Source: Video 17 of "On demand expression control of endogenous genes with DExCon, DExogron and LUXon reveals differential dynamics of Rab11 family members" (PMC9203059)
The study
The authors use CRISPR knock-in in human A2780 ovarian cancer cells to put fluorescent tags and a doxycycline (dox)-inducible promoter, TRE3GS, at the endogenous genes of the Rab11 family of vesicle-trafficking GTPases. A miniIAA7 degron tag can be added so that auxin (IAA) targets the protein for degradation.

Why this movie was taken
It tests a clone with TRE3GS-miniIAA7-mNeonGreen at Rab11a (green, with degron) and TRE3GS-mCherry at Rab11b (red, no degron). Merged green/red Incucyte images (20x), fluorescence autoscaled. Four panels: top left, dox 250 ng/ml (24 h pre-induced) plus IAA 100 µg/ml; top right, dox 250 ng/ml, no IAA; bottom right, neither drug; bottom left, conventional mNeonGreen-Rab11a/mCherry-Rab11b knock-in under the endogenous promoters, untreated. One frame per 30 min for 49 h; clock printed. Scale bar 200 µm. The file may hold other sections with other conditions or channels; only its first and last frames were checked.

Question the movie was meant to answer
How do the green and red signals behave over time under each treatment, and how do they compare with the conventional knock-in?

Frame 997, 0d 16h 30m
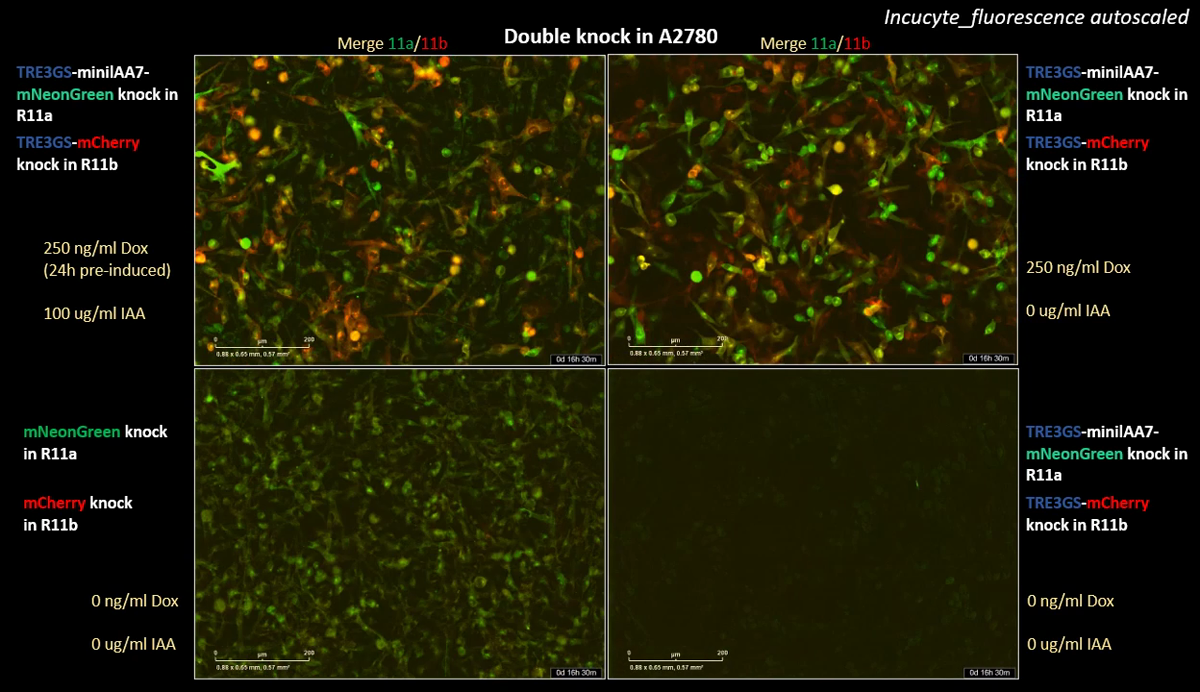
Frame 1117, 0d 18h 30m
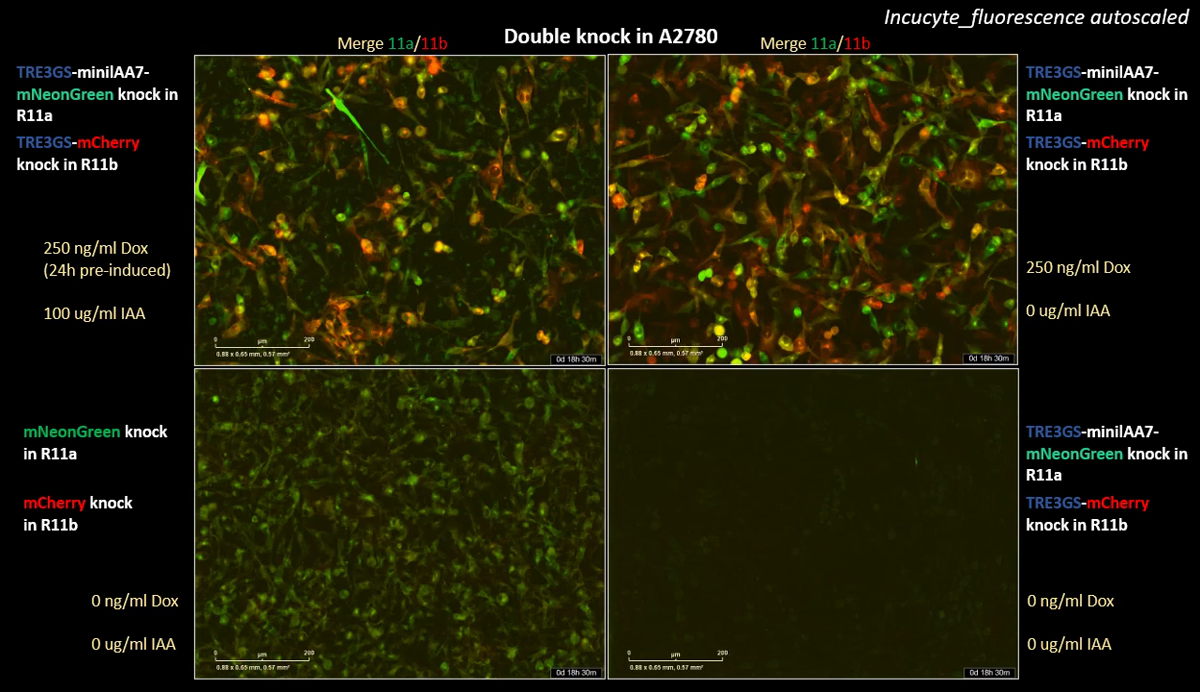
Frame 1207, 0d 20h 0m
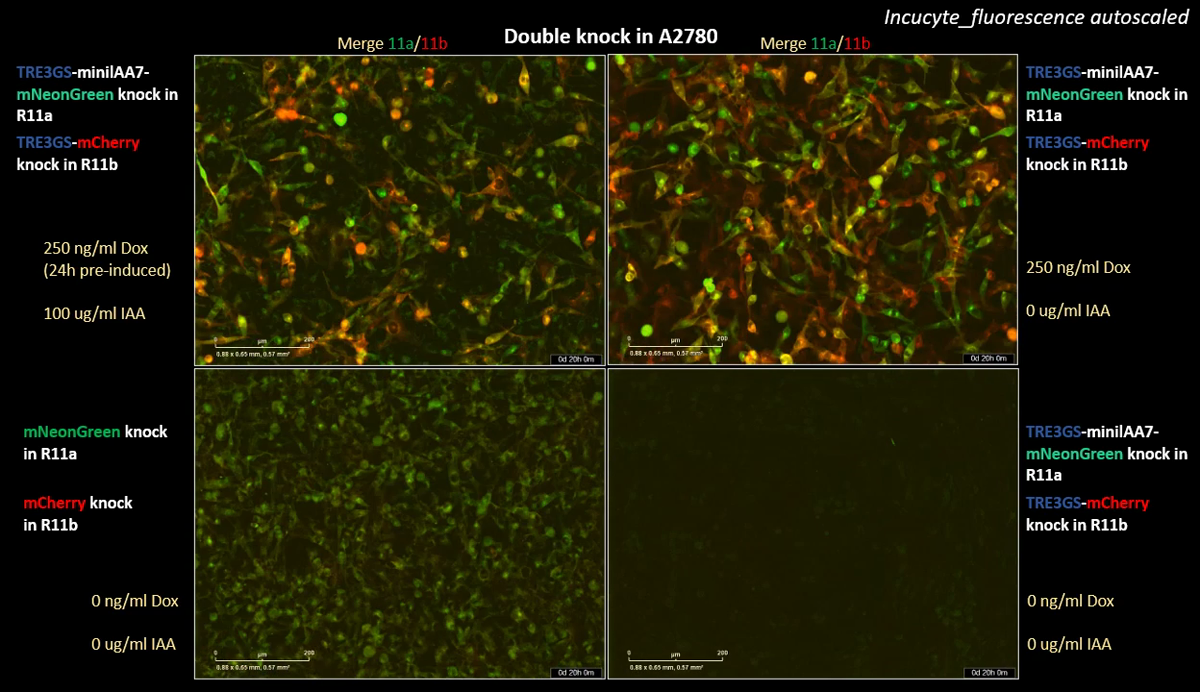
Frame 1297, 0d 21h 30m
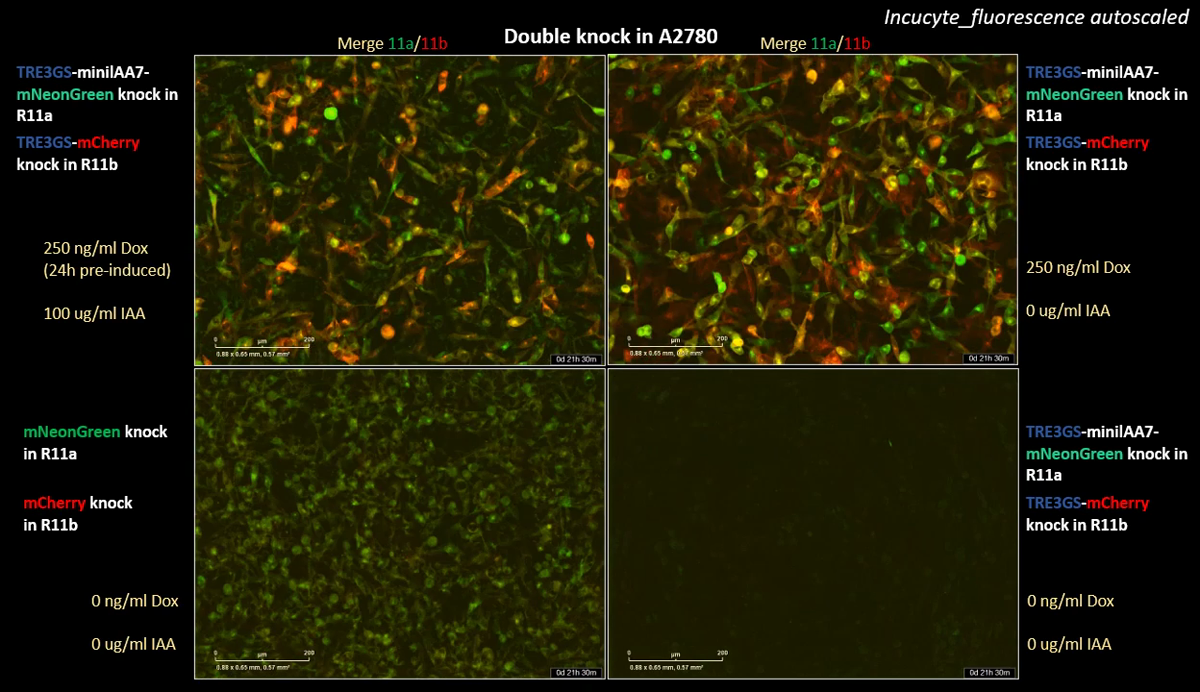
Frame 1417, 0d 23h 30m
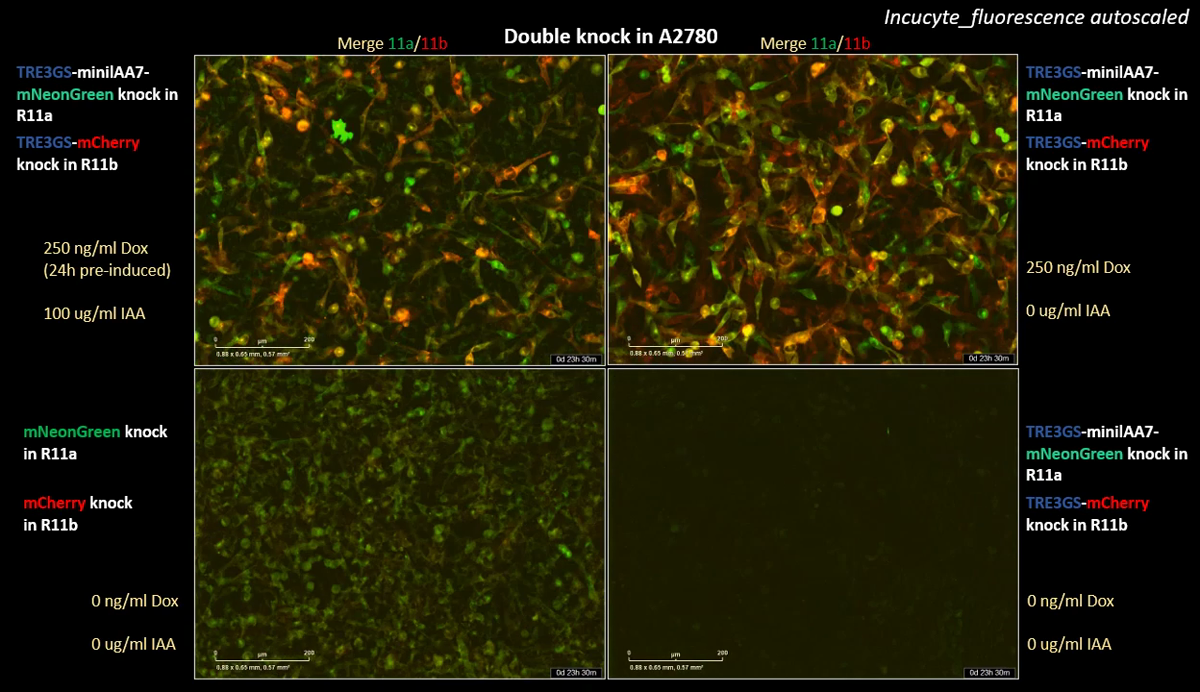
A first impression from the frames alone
One cell resists auxin-induced Rab11a loss for about a day, then fades over about 3 h while still elongated. Frames show this cell remaining among the brightest through rounding, respreading and long migration while neighbours become Rab11b-dominated. Between about 1d 17h 30m and 1d 20h it dims strongly without its neighbours dimming, leaving a faint streak. Stable escape suggests too little auxin-receptor F-box protein or a damaged degron; loss of signal suggests the escape was reversible. Leakage from a dying cell or leaving focus are alternatives, so delayed degradation is a guess.

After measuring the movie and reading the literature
Cells that resist auxin lose Rab11a late
In auxin-treated cells meant to shed green Rab11a, 3 cells that were still bright lost their green late and at different times; only 1 of the 3 clearly kept its red protein as an internal control, and the cause was not tested.

What cannot be settled comes first: the movie has no phase contrast, death dye or receptor channel, and my no-auxin comparison was uninformative. So neither survival of the fading cell nor dependence of the fade on auxin is shown.

Cells of this clone make two induced proteins: green Rab11a with a degron and red Rab11b without one. With auxin and dox, the well shifts from mixed colours to red. The first reader noticed a green cell that resists and then fades. The fade is real, but two cells were joined into one history.

Cell B respreads into the field near the top edge at about 23.5 h and is followed until about 44 h. It stays at the top of the green display range for about 18 h while travelling to the lower middle. From about 42 h it dims: mean green falls from 163 at 42.5 h to 93 at 44 h, and pure-green excess from 55.6k at 41.5 h to 0.5k at 45 h. The rest of the panel is flat, so autoscaling and focus are not the cause. The cell stays elongated, reshapes at one end and keeps a bright patch longest.

The upper-left cell the reader started from is cell A. It turns from green-yellow to orange between roughly 17 and 23 h with red held: the only one of three cells with a readable internal control. Cell C stays bright until about 33.5 h, then loses green, and some red, and shrinks, which looks more like leak or death.

My explanation is uneven auxin response, with late degradation. Mosaic receptor expression is established for this receptor-degron pair: single-cell-derived colonies are mixed, silenced cells keep the target, and selection restores degradation in the culture. The source authors saw non-responders in a polyclonal line and suggested truncated degrons; truncation alone would not give a late loss. Against me: B's fall looks faster than the bulk 2.5 h, auxin is toxic at this dose, C shrinks, and 0 of 2 other auxin movies repeat the event, though those carry the degron on Rab11b. Slow leakage remains a serious rival for B.

The paper plots only population curves and FACS for this clone. I found no printed single-cell trace of delayed loss, but my searches covered titles and abstracts only. What is left as new is small: late, asynchronous green loss in 3 cells, selective in 1. Unscaled traces with phase, a death dye and the mTagBFP2 receptor channel would decide it.

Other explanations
(1) Leak or slow death (B about 33%, C about 55%): for: quick loss with a juxtanuclear remnant; C shrinks and loses red; the authors report IAA toxicity at 100 ug/ml from 10 h in sparse cells. Against, for B: elongated and reshaping through about 3 h, no visible rounding or blebbing. Not excluded without phase.
(2) Reduced TRE3GS transcription in that cell with residual degradation (B about 15%): for: dox withdrawal plus IAA gives fuller loss in the paper. Against: dox present and panel red keeps rising; B's own red is unreadable.
(3) Covering by neighbours, focus or fusion/dilution (B about 10%): B ends inside a cluster of ring-like cells; against: green in the box is not conserved and neighbours are unchanged, though spread beyond the box was not measured.
(4) Display autoscaling or bleaching (about 2%): rest-of-panel percentiles flat.
(5) Permanently damaged degron, the authors' explanation for polyclonal non-responders: fits the persistence, not the loss unless the cell died.

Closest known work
PMC8599953 (opened by passages): same receptor and degron (AtAFB2, miniIAA7), mouse ES and HAP1 cells; refractory subsets and mosaic single-cell colonies through AFB silencing; puromycin restores degradation in the culture. Left as new: a bright cell losing its target late under constant auxin, seen in a movie; the passages read show colonies and FACS, not this. PMC9203059 (source, opened): non-responders in a polyclonal line, blamed on truncated degron; no late loss. PMC9273210 (abstract only): degradation depends on target, ligand and TIR1 dose.

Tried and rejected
Display scaling/focus as cause: rejected. Measurements that went against or did not help: (a) first fade scan, 6/37 auxin versus 8/101 no-auxin seeds fading, 14 and 58 tracks lost; it did not list B, so it fails its positive control; (b) green-minus-red tracks: weaker green objects dim in the no-auxin panel too, e.g. 146 to 74 and 158 to 83 within 2.5 h; the printed list was cut off, so not all were read; (c) box scan: 15 auxin seeds, many of them B repeatedly, 6 candidates of which 2 are the B fade, 3 are B or its presumed predecessor moving out of the box, and 1 (16 h) is a cell that rounds, fragments or divides and disappears; it missed A and C; no-auxin 7 seeds, 1 candidate, a moving pair and not a fade. So no auxin-specificity or frequency is claimed. (d) C's red falls with its green. (e) B's fade is faster than bulk. Automatic start for C failed in a check. Half-lives not fitted because the movie is saturated, autoscaled and compressed.

